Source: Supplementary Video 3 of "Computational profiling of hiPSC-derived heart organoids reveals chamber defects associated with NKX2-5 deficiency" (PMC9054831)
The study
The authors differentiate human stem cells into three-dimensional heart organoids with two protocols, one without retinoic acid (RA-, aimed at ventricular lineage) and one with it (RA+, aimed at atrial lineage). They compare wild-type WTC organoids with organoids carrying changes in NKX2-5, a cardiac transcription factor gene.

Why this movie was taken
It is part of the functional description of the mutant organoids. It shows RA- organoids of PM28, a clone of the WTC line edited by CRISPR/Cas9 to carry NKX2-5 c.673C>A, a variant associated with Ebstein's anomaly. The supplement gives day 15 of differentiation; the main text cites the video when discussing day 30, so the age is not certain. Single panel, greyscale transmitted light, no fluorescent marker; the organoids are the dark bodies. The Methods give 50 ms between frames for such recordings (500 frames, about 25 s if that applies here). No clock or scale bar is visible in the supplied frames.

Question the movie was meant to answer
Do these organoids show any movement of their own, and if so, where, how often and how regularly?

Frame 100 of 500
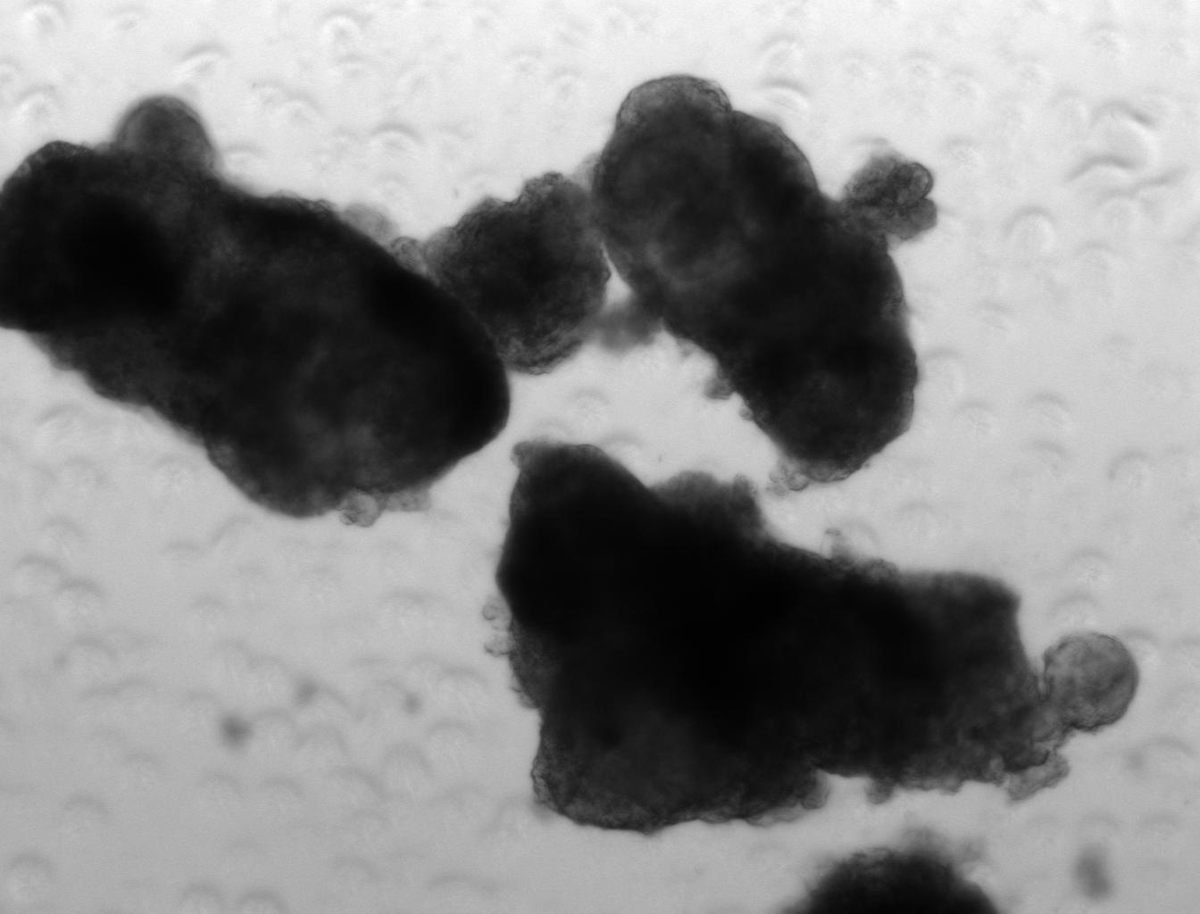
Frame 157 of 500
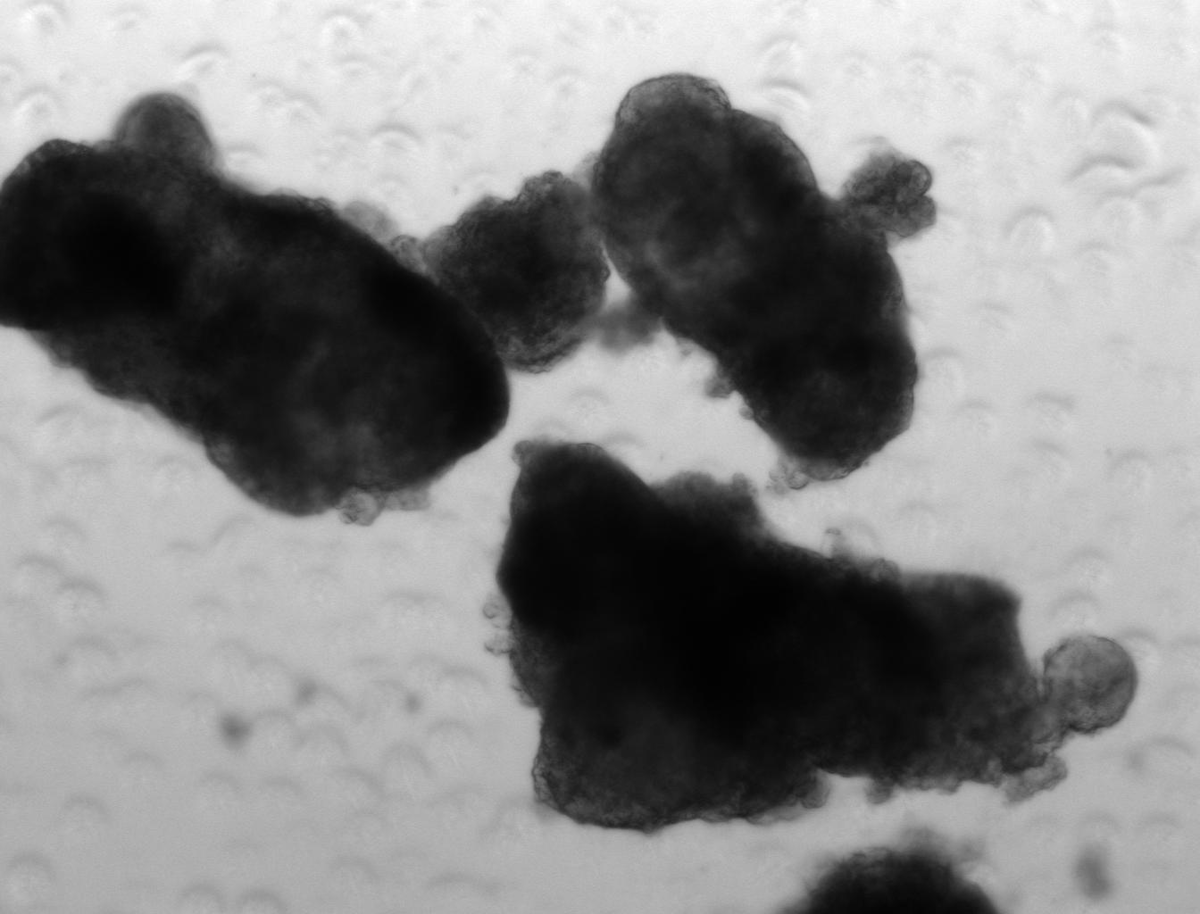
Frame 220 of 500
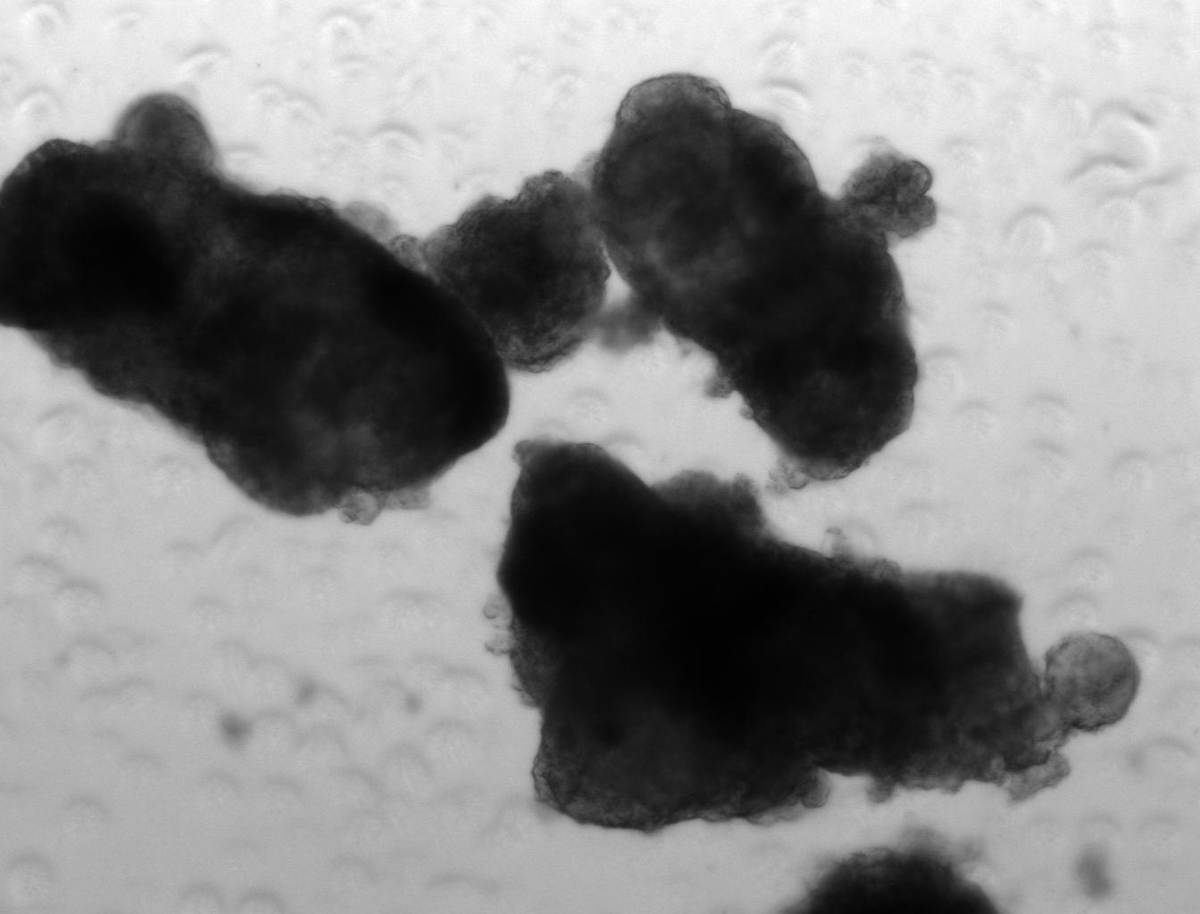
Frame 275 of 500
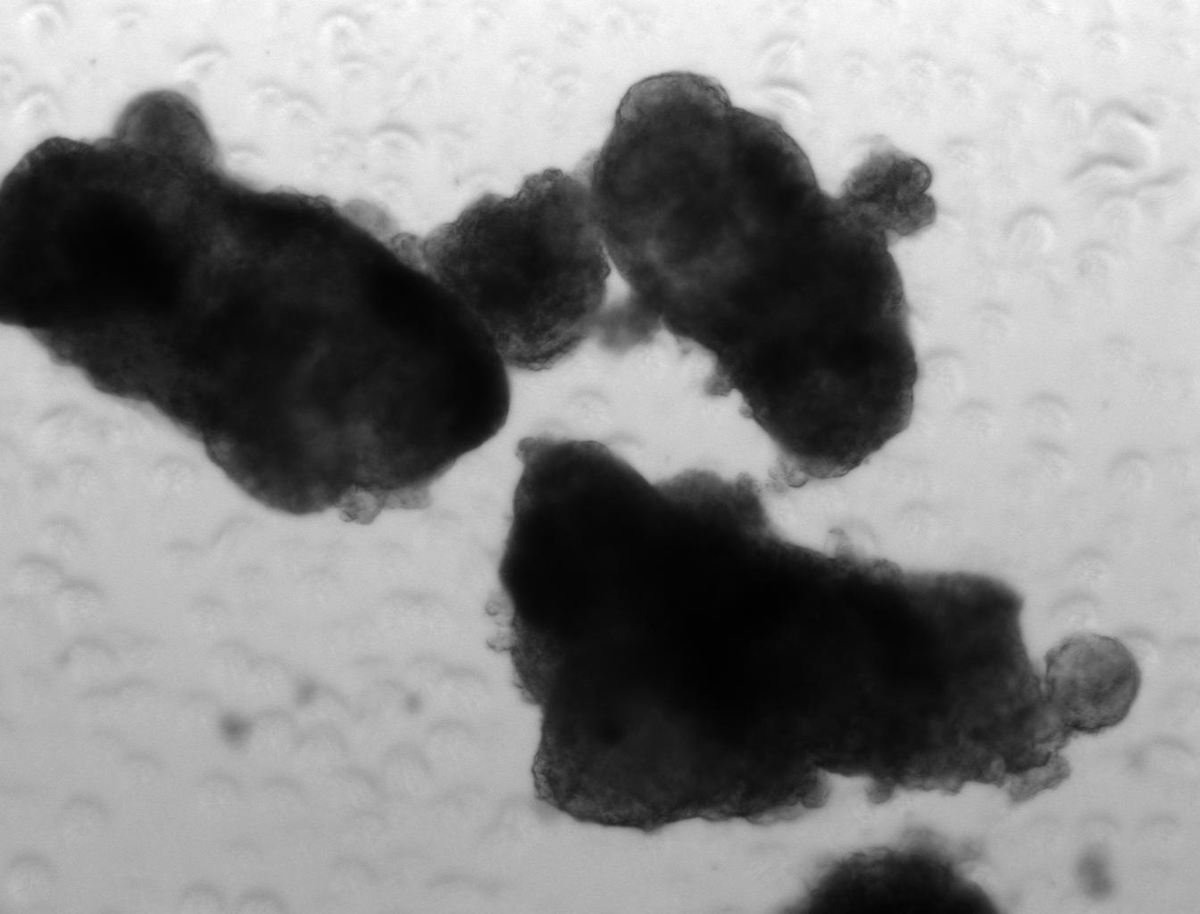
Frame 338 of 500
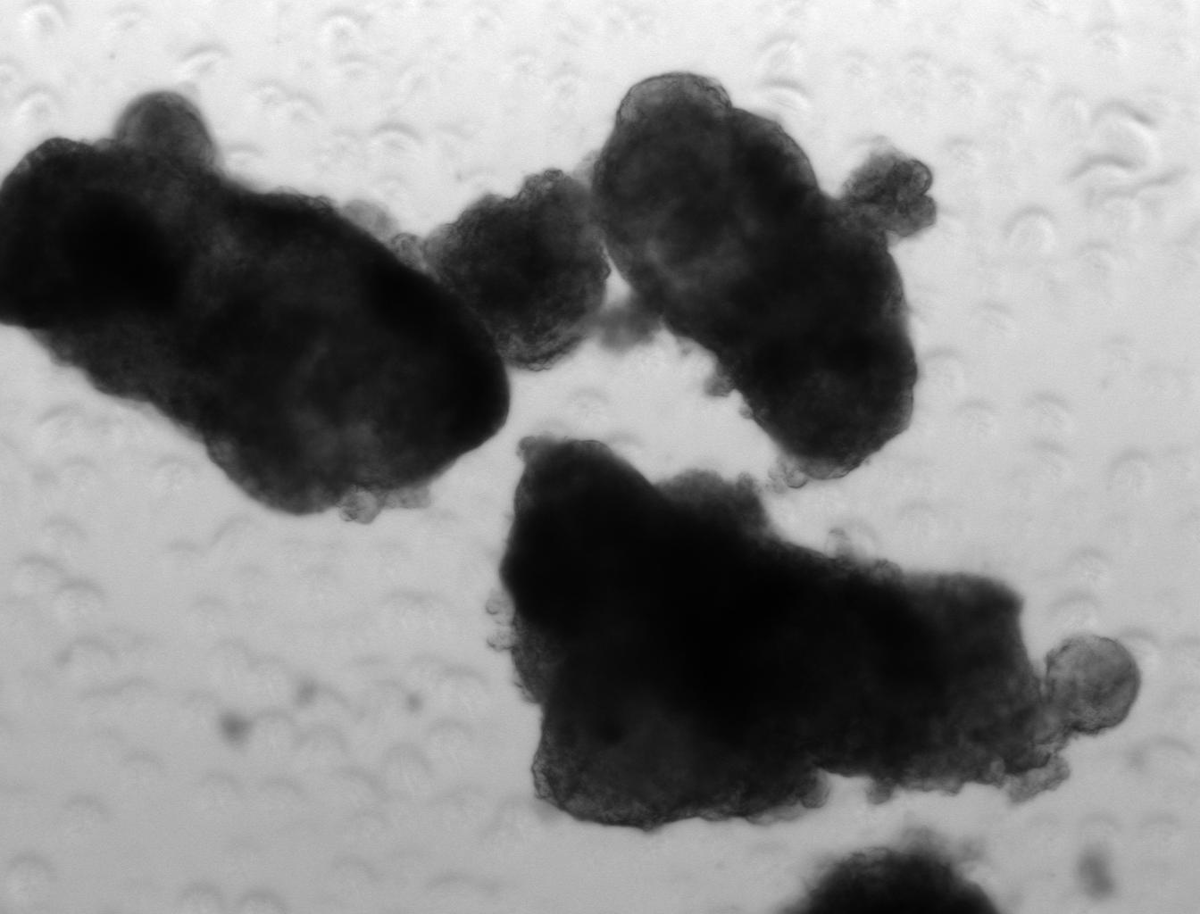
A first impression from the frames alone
The beat-to-beat irregularity may arise in the delay between the two ends, not in the pacemaker. In the notes the upper lobe peaks near frames 81, 155, 227, 301, 370 and 447 (intervals 74, 72, 74, 69, 77). The vesicle end peaks near 91, 160, 237, 308, 375 and about 457 (intervals 69, 77, 71, 67, 82). The early site is therefore about twice as regular as the late site, and the lag between them varies from about 5 to 10 frames. This suggests a fairly steady pacemaking group whose signal reaches the far wall after a variable delay, as can happen when excitation crosses poorly coupled or partly non-muscle tissue. If frames are 50 ms apart, a quarter to half a second is long. Well-coupled cardiomyocyte sheets conduct at centimetres per second or more and would cross millimetre-scale tissue much sooner. A change in conduction would be relevant to an NKX2-5 variant, but the movie cannot assign the cause. Slack tissue being pulled taut could also add delay, and peaks are read to only about 1 to 3 frames.

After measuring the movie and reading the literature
Mutant heart organoid: steady start, variable late wall
In one NKX2-5-variant heart organoid the left side shortens almost like clockwork while the far right wall follows after a variable delay, and over six full beats the three longest delays fell on the three beats in which a patch at the upper right moved first.

No electrical, calcium or wild-type test of the cause was possible, and everything below comes from six full beats of one organoid.

The lower organoid does not contract as one unit. On 6 of 6 beats the left body shortens 3.2-3.5 frames before the lobe, and the wall carrying the end vesicle shortens after both. Left and lobe keep time well (interval SD 1.7 and 1.6 frames, mean about 73). The wall does not (SD 4.0), because the lobe-to-wall lag runs from 3.7 to 9.0 frames. Timing error is below 0.1 frame, and distances between points on the same organoid cannot carry the rocking shared by the floating organoids. The first reader's observation stands. The difference in interval variance is borderline (p=0.06) and smaller when peaks are used; the lag variation is secure.

The proposed cause needs changing. A patch at the upper right, near the late wall, moves first on 3 of 6 beats, leading the left body by 3.9, 5.0 and 7.3 frames. Those beats have the three longest lags (6.8, 7.4, 9.0, against 3.7-5.0) and the slowest wall shortening (about 0.60 against 0.84 px/frame). With 15% onsets the groups only just separate, and the perfect rank order depends on which patch distance is used. The link was found after looking. The partial first beat has a fast wall but an intermediate lag, and cannot test it.

So the picture is less one steady pacemaker with a random delay than incompletely coupled zones, one of which sometimes moves first. Whether that patch is a true second start site is inferred. Left intervals after an early patch (two cases) are slightly longer, so weak resetting remains possible. Refractory tissue left by the patch would predict shorter lags with longer leads; the reverse is seen. Loss of simultaneous drive, or altered tension as the patch relaxes, both fit.

In other movies variable lag appeared in 0 of 2 timed organoids or clusters (Del33 RA-, PM28 RA+). That test used tile velocity, was not run in identical form on the main movie, and rested on 8 of 55 tiles in PM28 RA+. The variant cannot be blamed: irregular shape and few cardiomyocytes (13.4% ACTN2-eGFP positive in PM28 RA-) are equally good reasons.

In the passages and figures examined the paper reports percentage beating and mean rate, not regional timing. Its plotted PM28 rates do not match 16.5 per minute at 50 ms, so lags stay in frames. Delayed spread through fused spheroids and wandering start sites in 2D cultures are known; this is a new instance of that kind.

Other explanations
1. Single steady pacemaker plus random path delay (first reader). For: regular left and lobe. Against: first movement is at upper right on 3 of 6 beats, and these are the 3 longest lags. An unseen common pacemaker with variable paths to patch and wall is not excluded. About 20%.
2. Mechanical: early right contraction and its relaxation change tension and delay or slow visible wall shortening. For: slower wall on 3 of 3 early-patch beats and two humps in the patch trace. Against: wall length stays nearly flat, then shortens abruptly, with similar final amplitude (2.37-2.69 px); yet the amplitude is itself slightly smaller on early beats (2.44, 2.37, 2.48 against 2.68-2.69), which a mechanical account allows. About 30%, and may coexist with the best explanation.
3. Wall fatigue or rate-dependent slowing. Against: longer rest since the last wall beat goes with longer lag (r=+0.93, n=5, partly built in). Below 10%.
4. Rocking, drift or reading error. Against: distances immune to rigid motion; error below 0.1 frame. Motion out of the focal plane is not measured. Below 5%.
5. Pull from a neighbouring organoid. Against: neighbours show only common movement of at most about 0.7 px in the same windows. Below 5%.

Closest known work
Nearest opened: PMC5929561 (passages). Fused cardiac spheroids with a fibroblast centre conduct with about 102 ms step delay against 6 ms through myocytes, with double depolarisations. Same: discontinuous spread through poorly coupled 3D tissue. Differs: paced, engineered, voltage-mapped. What is left as new here is only the pairing, in one spontaneously beating organoid, of a longer and slower wall response with an early-moving second site on 3 of 6 beats.
PMC8920264 (passages opened): pacemaker region relocates between consecutive beats in 2D stem-cell cardiomyocyte cultures. Same: unstable start site. Differs: 2D, electrical; no wall lag in passages read.
PMC11838751 (passages opened): 3D activation maps of cardiac organoids, mean 5.1 cm/s; no variable lag in passages read.
PMC10487652 (passages opened): NKX2-5 knockout hiPSC cells have altered connexins and reduced contraction; no inter-site lag in passages read.
PMC4001877 (search abstract only): Nkx2-5+/- mouse hearts have a prolonged atrio-His interval.
PMC12900431 (search abstract only): phase resetting in hiPSC-CM spheroids.

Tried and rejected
Raw peaks as read by eye: reproduced, but vesicle peaks overstate scatter (SD 6.6 against 4.0 from wall length). Velocity-pattern decomposition: patterns overlapped (up to 0.59) and put patch peaks at several frames on non-early beats, so distances were preferred. Failed readings: lobe distance 13-16 mis-timed beat 6, and wall distance 21-30 mis-timed the 15% onset on beats 2 and 4; neither is used, though the 50% times of 21-30 agree with the main wall measure. Preceding lobe interval as predictor: r=0.40, p=0.51. Refractory block by the early patch as sole account: a longer lead gives a longer lag. Speed from lag: no scale bar and uncertain frame time, not claimed.

